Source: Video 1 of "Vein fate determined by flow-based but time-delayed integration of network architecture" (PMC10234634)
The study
The authors film the vein networks of the slime mold Physarum polycephalum, either whole or close up, and measure vein radius and internal fluid flow over time to ask how the two are related.

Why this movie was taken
It is one of the close-up recordings, at a magnification high enough to see particles naturally present in the cytoplasm, which are used to measure flow. It includes three veins the authors index as #H, #I and #J; the frames do not label which is which. The network grew from microplasmodia between two layers of agar; no drug or stimulus is mentioned. Bright-field, single panel, no fluorescent marker; the organism is dark on a light background. Frames come in repeats of five short-interval frames (600 ms by the caption) and one longer exposure (2.5 s), which typically appears as a bright flash: an imaging effect. The clock (h:m:s) runs from 0:00:00 to 1:19:14. Stated scale 0.353 µm per pixel; whether this holds at the 720-pixel size of this file is unsure.

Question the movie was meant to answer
How do the width of each vein and the flow inside it behave over the recording?

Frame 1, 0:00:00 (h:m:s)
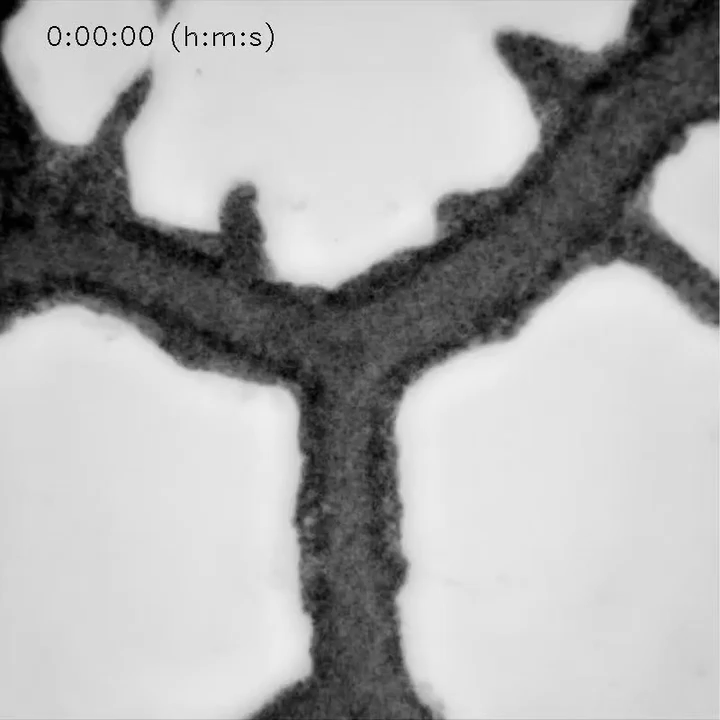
The plasmodium of Physarum is one giant multinucleate cell that circulates its own cytoplasm through a network of tubes. Each vein has a gel-like ectoplasmic wall containing contractile actomyosin, around a fluid endoplasm that carries nuclei, organelles, nutrients and signals. From other work, the walls contract rhythmically, roughly every one to two minutes, in waves across the network, so the endoplasm shuttles back and forth. Over longer times veins can also widen, thin or disappear, and flow-generated shear at the wall is one proposed cue. The recording can test this by following radius and particle motion together, separating fast pulsation from slow remodelling.

At the start, three veins meet at an open Y-junction: two broad arms and a narrower stem that joins more cytoplasm at its far end. All three look well established, with dense, dark wall zones flanking a paler, granular lumen that continues through the junction, so fluid can probably pass between them. The arms also bear thinner side branches and short, blunt stubs, which could be new sprouts or remnants of retracted veins. A single frame shows neither flow direction nor contraction phase, so the present widths are only a baseline, and nothing yet shows which vein will grow or shrink.

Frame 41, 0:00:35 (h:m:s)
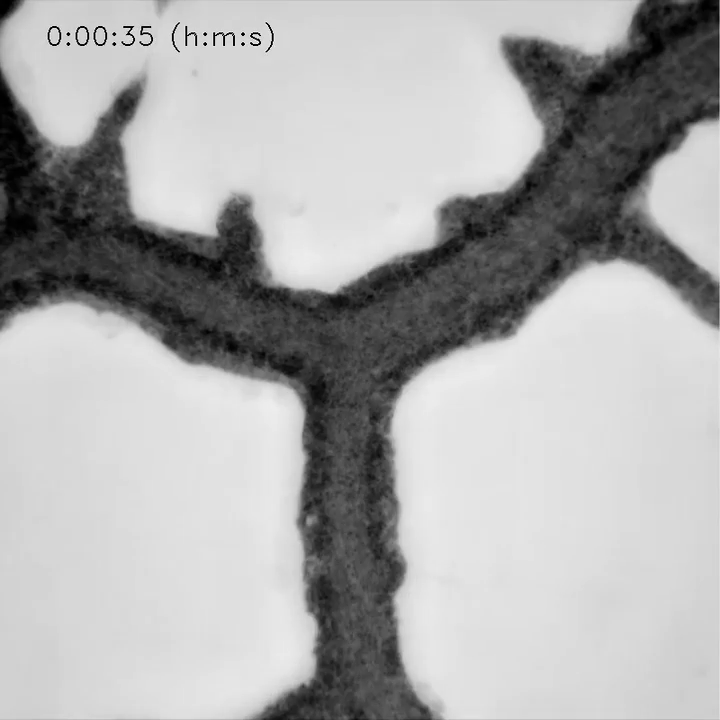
The network appears to be entering a contraction: actomyosin in the vein walls is probably shortening and squeezing endoplasm out of this region. The stem narrows slightly, by roughly a tenth near the junction, as both its edges move inward, and the arms tighten less. Most of this comes in the second half of the interval. The blunt stub on one arm and the pointed side branches shorten at the same time, as expected if fluid drains from them into the main veins when the local wall tightens.

A change this small within 35 seconds, shared by several structures, fits part of a contraction cycle better than lasting vein loss; only its reversal would confirm that. The lumen remains open through the junction, and its granules now form faint streaks along the vein axes, suggesting flow, though its direction and speed cannot be read here. Shortening also makes the stubs look like pulsating, fluid-filled extensions, without settling whether they are sprouts or remnants.

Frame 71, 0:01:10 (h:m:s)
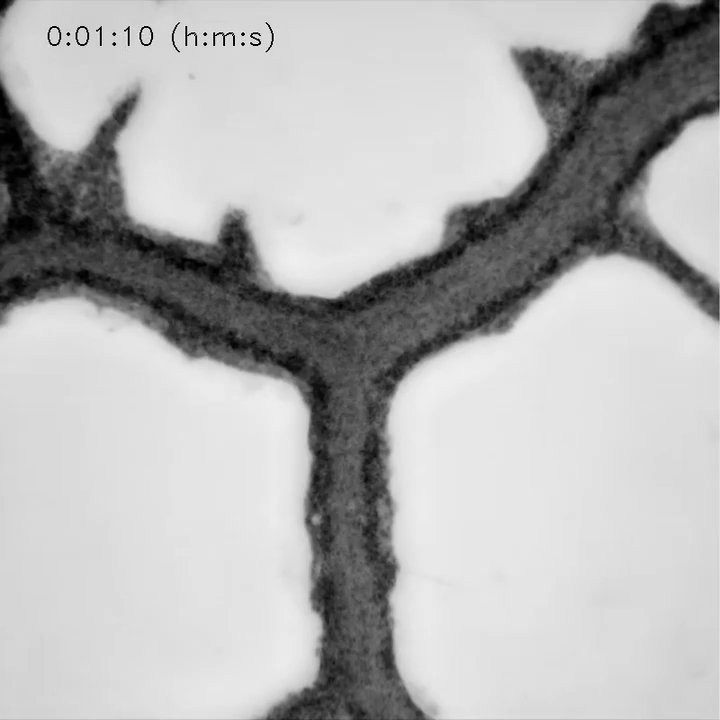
The network is still contracting, and the squeeze now clearly includes the arms as well as the stem. The stem loses roughly another tenth of its width, while the thin side branch on one arm and the blunt stub narrow more obviously, as if they are giving up endoplasm to the larger veins. In the stub-bearing arm, the dark wall zones and the outer outline move inward together and by about the same distance, with a pale fringe of fairly constant width between them. The whole tube is therefore closing, as expected if the contractile ectoplasm pulls its outer layer, perhaps thin cytoplasm or slime, along with it.

The lumen also becomes paler, consistent with a shallower vein holding less light-absorbing cytoplasm. Most of the change is over by 0:01:01, and the last nine seconds add little, so the contraction may be nearing its peak. No vein has yet re-expanded, so a reversible pulse remains likely but unproven, and the flow direction is still unreadable.

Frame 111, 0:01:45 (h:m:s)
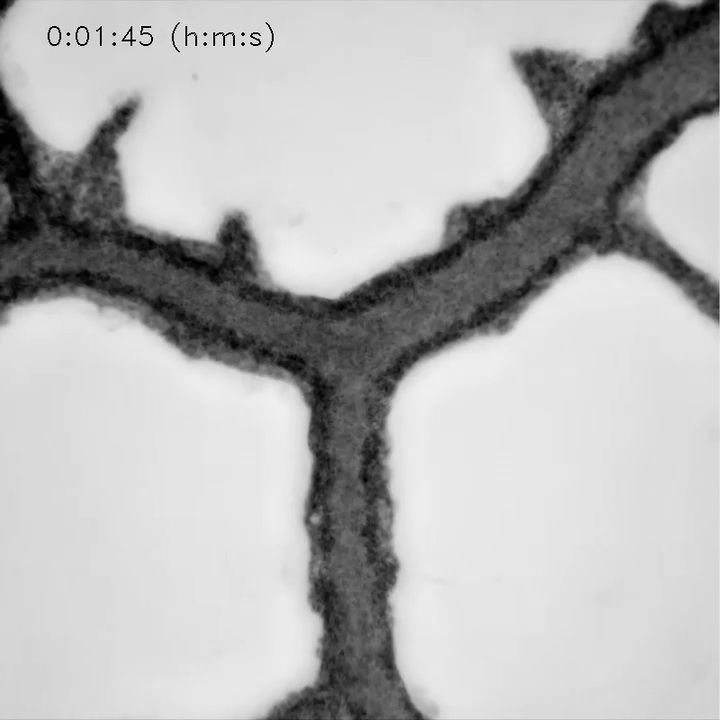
The network passes through its narrowest phase as a whole: squeezing has stopped in the stem and in both arms, and actomyosin tension in the walls probably peaks here. All three veins reach their minimum at about 0:01:20 to 0:01:30, with the stem roughly a fifth narrower than at its widest near the start and the arms about a tenth narrower. By 0:01:45 most of the outlines have edged outward again by only one or two per cent, too little to call refilling but in the direction of relaxation.

The three veins stall within seconds of each other, so they are squeezed almost in step rather than by a wave that visibly crosses the junction. In the stub-bearing arm, the dark wall zones and the outer outline both hold still, which fits a wall that moves as one unit. The thin pointed branch on that arm still retracts a little at its tip, probably still losing endoplasm. Clear re-expansion remains to be shown, and flow direction is still unreadable.

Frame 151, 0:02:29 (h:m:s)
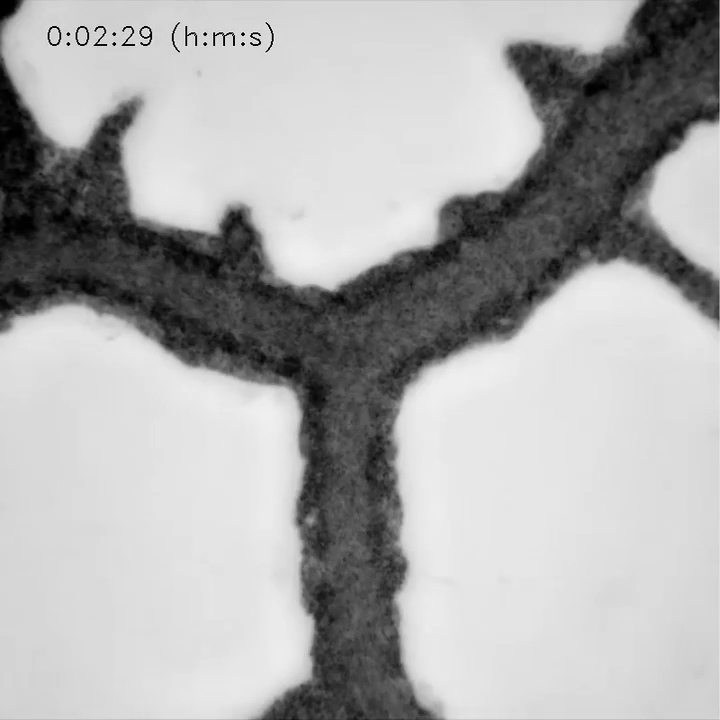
The network has switched from contraction to refilling: actomyosin tension in the vein walls is probably relaxing, letting endoplasm enter under pressure from regions contracting elsewhere. The stem widens by roughly a fifth, regaining about what it had lost, and both arms swell with it. This is the reversal the earlier notes were waiting for, so the narrowing was a reversible pulse rather than vein loss.

Change is slight up to 0:01:54, becomes clear by 0:02:03 and continues to the end. The lumen darkens while the background stays steady, as expected if the veins also deepen and hold more light-absorbing cytoplasm. In the stub-bearing arm, the dark wall zones and the outer outline move outward together, reversing the squeeze without a change in the fringe between them. The stub and thin side branches thicken too, so they probably refill from the main veins. Stem and arms reopen almost together, which again points to near-synchronous contraction across this junction. Flow direction remains unreadable.

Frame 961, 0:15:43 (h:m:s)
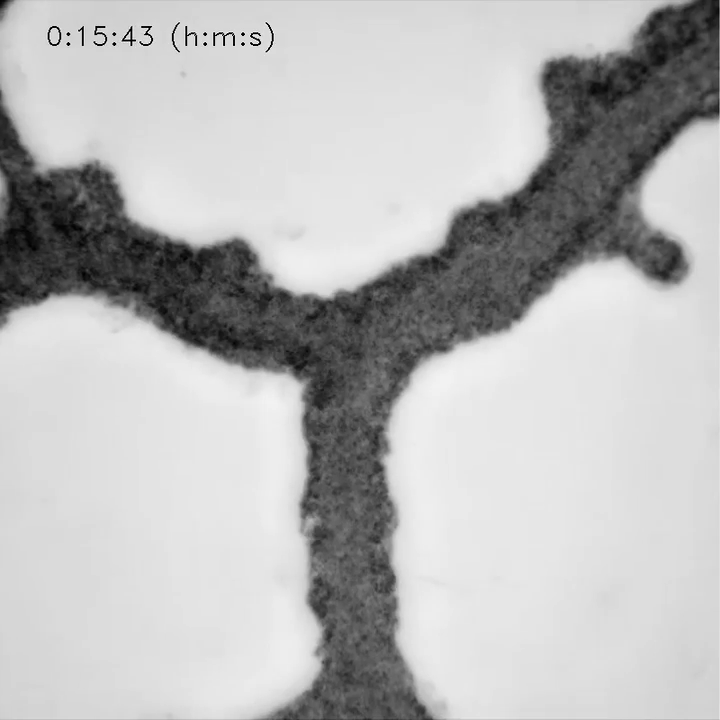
Over these 13 minutes the network prunes its side branches while the main Y keeps pulsing. On the arm without the blunt stub, the thin branch that ran out of view has broken somewhere beyond it: its free tip is in view by about 0:12:00, tapers as it shortens, and rounds into a knob after 0:14:15. The pointed branches on both arms and the blunt stub have also sunk to low bumps. Their cytoplasm is probably being drawn back into the larger veins; for the thin branch, this is retraction rather than sprouting. A dead end carries no through-flow, so low wall shear could favour its loss, but neither flow nor the break itself was seen.

The stem narrows by about a fifth to a quarter between 0:13:30 and 0:14:42, then largely reopens, a pulse of much the same depth as the first. Its fullest state is slipping, however: each cycle reopens it slightly less, so by 0:13:30 it is up to about a tenth narrower mid-stem than at its fullest near 0:02:47. Slow loss of calibre has therefore probably begun beneath the rhythm.

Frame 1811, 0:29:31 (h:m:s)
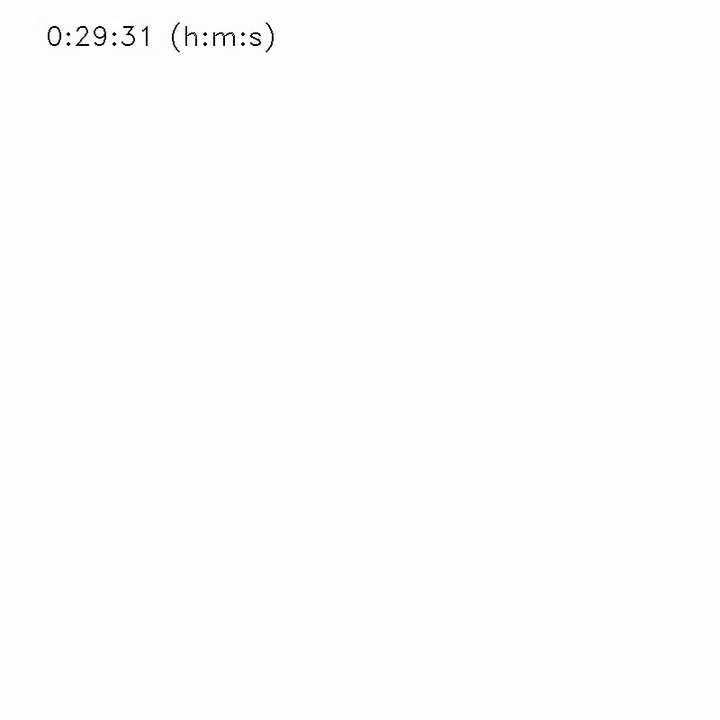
The network is now losing calibre in its main veins as well as its side branches, while the contraction rhythm continues. In the last cycle the walls squeeze to a minimum near 0:27:47 and reopen to a maximum around 0:29:06. Stem and arms open almost together, the stem by about a quarter and the bent arm, which bore the knob, slightly more. That arm's pulse is now about twice as deep for its size as at the start, so the pump has not weakened. Even fully open, the stem is roughly a fifth narrower than at its fullest near 0:16:00 and the bent arm about a tenth narrower, whereas the arm that bore the blunt stub has hardly changed. The stem is therefore shrinking ahead of both arms.

The knob has gone, leaving a pale swelling at its old base, and the bumps are flatter, supporting retraction with cytoplasm probably drawn back into the network. The dark wall zones are also less distinct and all the veins paler, perhaps because they are shallower or the ectoplasm is thinning. Volume may be moving elsewhere; low shear is one possible cause, but flow remains unmeasured. The longer exposure washes out 0:29:31; at 0:29:24 the veins are already narrowing again.

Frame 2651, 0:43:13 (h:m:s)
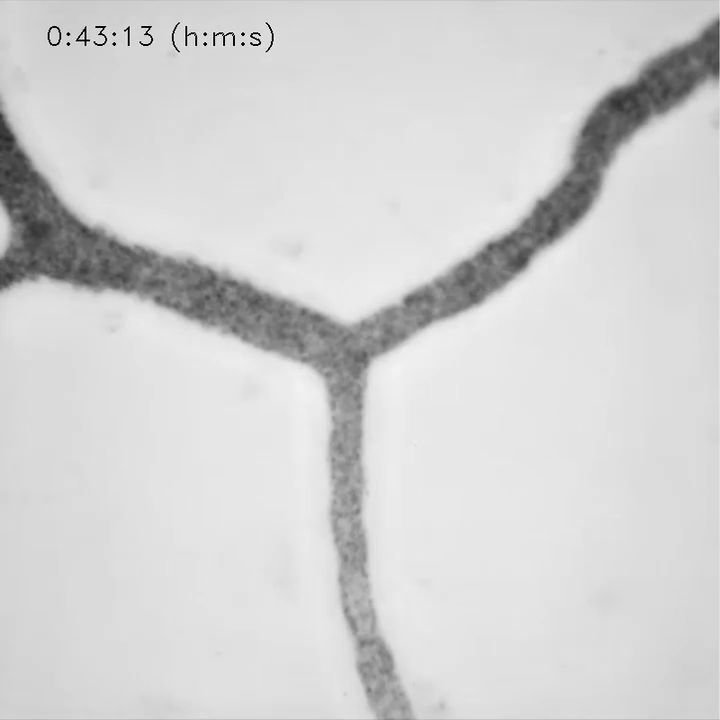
The network is now draining all three veins quickly, and the stem most of all, while what remains of the Y still pumps. Since 0:29:31 the stem has lost more than half of its fullest width, the bent arm about half and the arm that forks at its far end about a third, with most of the loss after 0:33:00. The last side bumps are gone, and the dark wall zones have given way to almost uniform, granular cytoplasm, so the ectoplasm has probably thinned or partly turned to fluid. The stem is also distinctly paler than both arms, so it is probably the shallowest vein.

The squeezes are large for such thin veins: in the last cycle the bent arm loses more than a third of its width. It narrows early and is reopening near the junction by 0:42:19, while the forked arm stays broad until about 0:41:44 and is narrowest around 0:42:19 to 0:42:38. The arms were nearly in step before, so this lag of some 20 to 30 seconds suggests that coordination across the junction is loosening, or that a contraction wave now crosses it. The stem barely refills and keeps a local constriction near its far end. Granules streak along the veins during narrowing but look more dot-like at 0:43:13, suggesting that flow slows; its direction is unreadable.

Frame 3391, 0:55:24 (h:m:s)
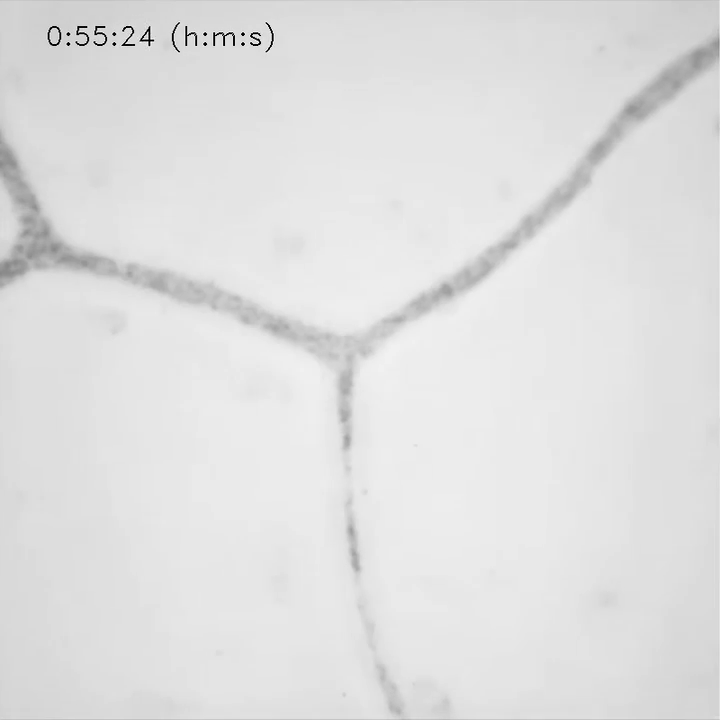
The network is now abandoning the stem and draining both arms, so pruning has reached the main Y. Since 0:43:13 the arms have lost half or more of their width and become much paler, as expected if they also became shallower. Cytoplasm has probably moved to veins out of view. The bent arm has straightened too, perhaps because its wall is under tension as it empties.

The stem has collapsed most, and by 0:50:43 its far part is a thread. It still conducts, and here flow becomes visible for the first time: between 0:52:02 and 0:52:46 a dark slug of granules travels along most of the stem toward the junction, leaving the far part almost empty behind it. A second slug enters from the far end near 0:54:30 and is midway by 0:55:24. The stem is therefore probably being emptied into the arms in pulses through a fine tube. Its walls close while fluid still moves, so flow need not stop before a vein collapses; because resistance rises steeply as a tube narrows, falling flow could still hasten its loss.

The forked arm still narrows between 0:53:12 and about 0:54:23, then barely recovers and pinches near its fork by 0:55:24. Contraction probably persists, with incomplete refilling.

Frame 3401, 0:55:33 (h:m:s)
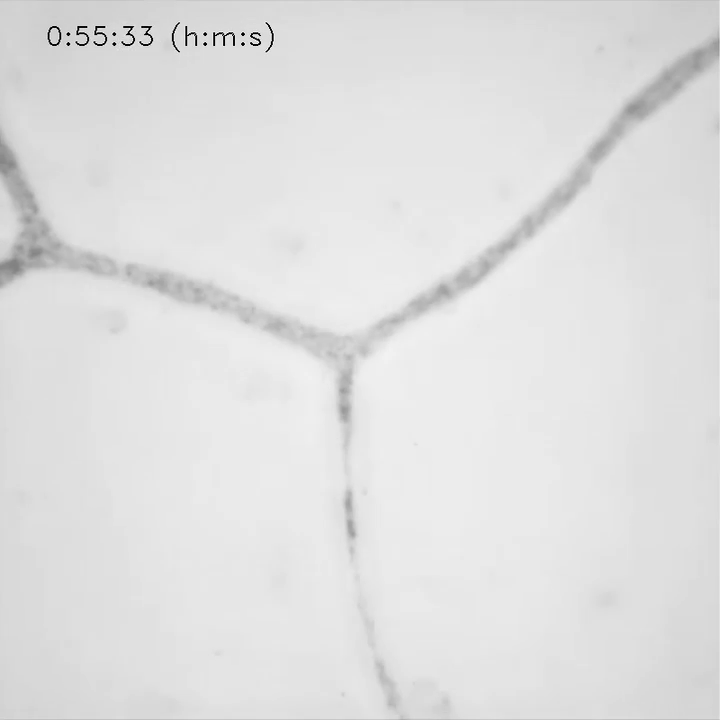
The dying stem still works as a fine tube, and its cytoplasm keeps the direction of the earlier slug: toward the junction. Over nine seconds the granule plug attached to the junction and the separate clump below it both move up by about two stem widths, keeping much the same spacing, while the junction stays in place. Clumps on separate pieces of tube would not be expected to shift together, so a thread of endoplasm probably connects them. The near plug also packs tighter and slightly thicker. A second slug moving the same way makes one-way emptying into the arms more likely than shuttle streaming, although matching clumps between two moments is an inference.

In the forked arm, the pinch near the fork stays put and becomes a nearly clear gap, so it is probably a local constriction rather than a gap drifting with the flow. Arm widths barely change.

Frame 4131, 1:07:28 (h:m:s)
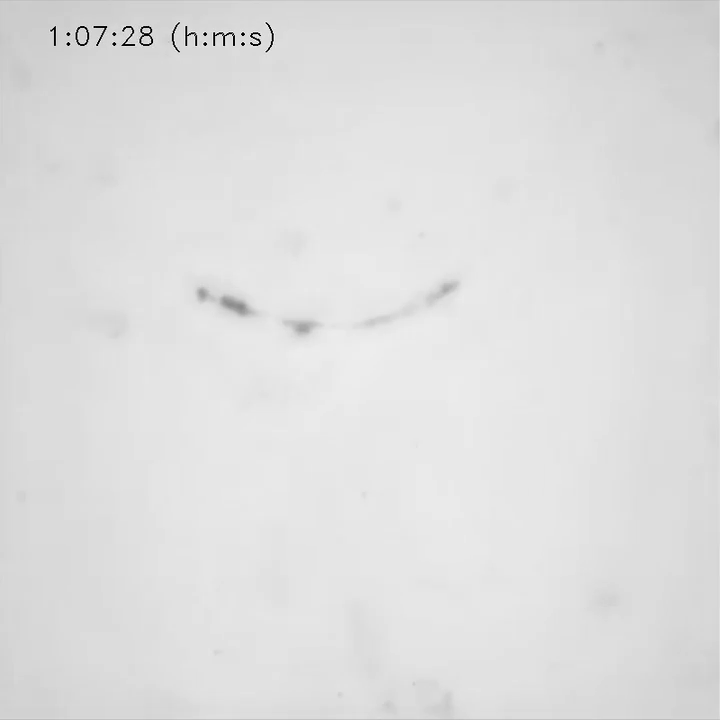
The network breaks its last links here one by one, leaving an isolated piece of vein. The stem goes first: between about 0:58:48 and 0:59:14 its thread parts below the plug at the junction. The plug then shrinks to a small bump while a dark slug moves from the junction into the forked arm, so the stump probably empties there. The far piece of stem recoils the other way, as a thread under tension would, and between 1:02:01 and 1:02:54 it abruptly pales and blurs in place, leaving a faint smudge. One branch of the fork withdraws by about 1:00:42, so the forked arm becomes a single curved thread. The bent arm then thins and separates between 1:03:57 and 1:04:13, and the forked arm's thread parts between 1:05:25 and 1:05:41.

Both outer stumps withdraw out of view by 1:06:35, probably rejoining the surviving network. The stranded piece shortens by about a third between 1:05:51 and 1:07:28, mostly from its forked-arm end, where cytoplasm gathers into a dark knob and a denser clump. Released wall tension and actomyosin contraction could both drive this retraction.

With no visible connection, the fragment has lost any through-flow that could supply it. Rhythmic refilling is no longer apparent, but loss of shear as the cause remains untested because flow was not measured against width.

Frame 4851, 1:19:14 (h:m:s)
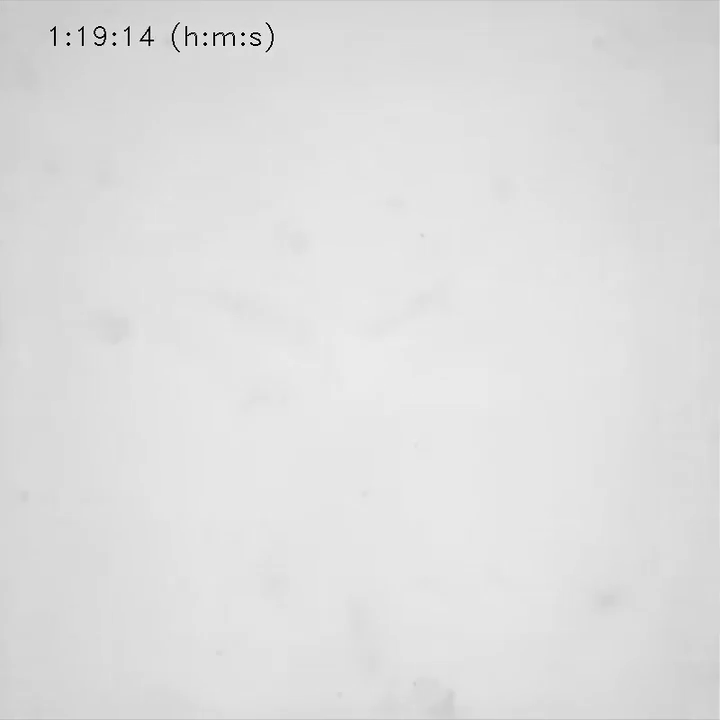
The plasmodium no longer has a vein here: the stranded fragment balls up and then abruptly breaks down where it lies. Up to about 1:11:00 it keeps shortening, its cytoplasm gathering into two dark knobs on the forked-arm side and a streak on the bent-arm side. At 1:11:18 the larger knob looks mottled. Within the next 35 seconds both parts spread into pale clouds wider than the bodies they came from, and most of their light-absorbing material is lost rather than merely spread out. The cell membrane has probably ruptured and released the endoplasm, as may have happened to the stem's cut end; creeping away or draining through a thread would not leave a cloud in place.

The clouds fade by about 1:13:00 to two faint, diffuse streaks with a gap at the old junction. These barely change through 1:19:14, with no pulsing, so they are more likely slime or cell residue than working cytoplasm. Physarum is known to leave slime from its sheath where it has been [PMC5679387].

Over the recording, side branches went first, then the stem, then both arms, with reversible pulses riding on a slow decline. That order fits a cascade in which losing one vein reduces flow through its neighbours, but falling pressure or wider withdrawal of the cell could also explain it, because flow was not measured against width.

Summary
This single giant cell pumps endoplasm through tubes whose contractile walls squeeze and relax. From 0:00:17 the three veins narrowed almost in step until about 0:01:28, then refilled by 0:02:47. This repeated about every two and a half minutes, slower than the one to two minutes first quoted. Slow pruning ran beneath the rhythm. Side branches retracted by 0:15:43, and the stem reopened slightly less in successive cycles. By 0:29:06 it was about a fifth narrower than at its fullest near 0:16:00, the bent arm about a tenth, and the forked arm hardly changed. All three then shrank fast, and by 0:43:13 the stem had lost more than half of its width at 0:29:06. By 0:55:24 it was a clumped thread and the arms had lost half or more of their width since 0:43:13. The stem parted near 0:59:00, the bent arm near 1:04:05 and the forked arm near 1:05:30. The outer stumps withdrew, probably returning cytoplasm to the network. The stranded fragment shortened, then dispersed in place between 1:11:18 and 1:11:53, leaving only faint residue.

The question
The movie answers the question partly. Width is clear: all three veins pulse reversibly while shrinking over tens of minutes until none remains. Pulsing alone does not doom a vein: in another close-up of the study, a vein pulsed for 2 h 19 min and kept its calibre. The stem shrinks and breaks before the arms, but I cannot match these veins to #H, #I and #J. Flow becomes readable only late, when the stem is a thread: two slugs of granules cross it, both toward the junction (0:52:02 to 0:52:46, and from about 0:54:30 to 0:56:27). After the break, a further slug enters the forked arm. So the stem still carries fluid while it collapses. The frames examined are too far apart to follow granules in the full veins, so they cannot show whether falling flow or shear precedes shrinkage; particle velocimetry on the short-interval frames is needed.

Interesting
1. The veins pale and lose their dark wall zones well before they lose most of their width. They may become shallower first, or the ectoplasm may turn fluid. I am confident of the fading, not its cause. Optical sectioning with labelled actin could separate these.

2. The pump does not weaken as the veins shrink. The bent arm's squeeze is about a tenth of its width at the start, about a quarter by 0:28 and more than a third by 0:42, and the two arms, once in step, then differ by some 20 to 30 seconds. Loss of calibre is therefore probably not a failure to contract; incomplete refilling is more likely. I am confident of the measurements, less of the reading. Comparing relative amplitude and phase in dying and surviving veins would test it.

3. Cut ends follow two fates. Stumps still joined to the network withdraw out of view, whereas the isolated fragment, and the cut tip of the stem, suddenly disperse in place. I am confident of the dispersal and moderately confident that it is membrane rupture. A membrane dye or a fluorescent cytoplasmic tracer would show whether the contents leak out.

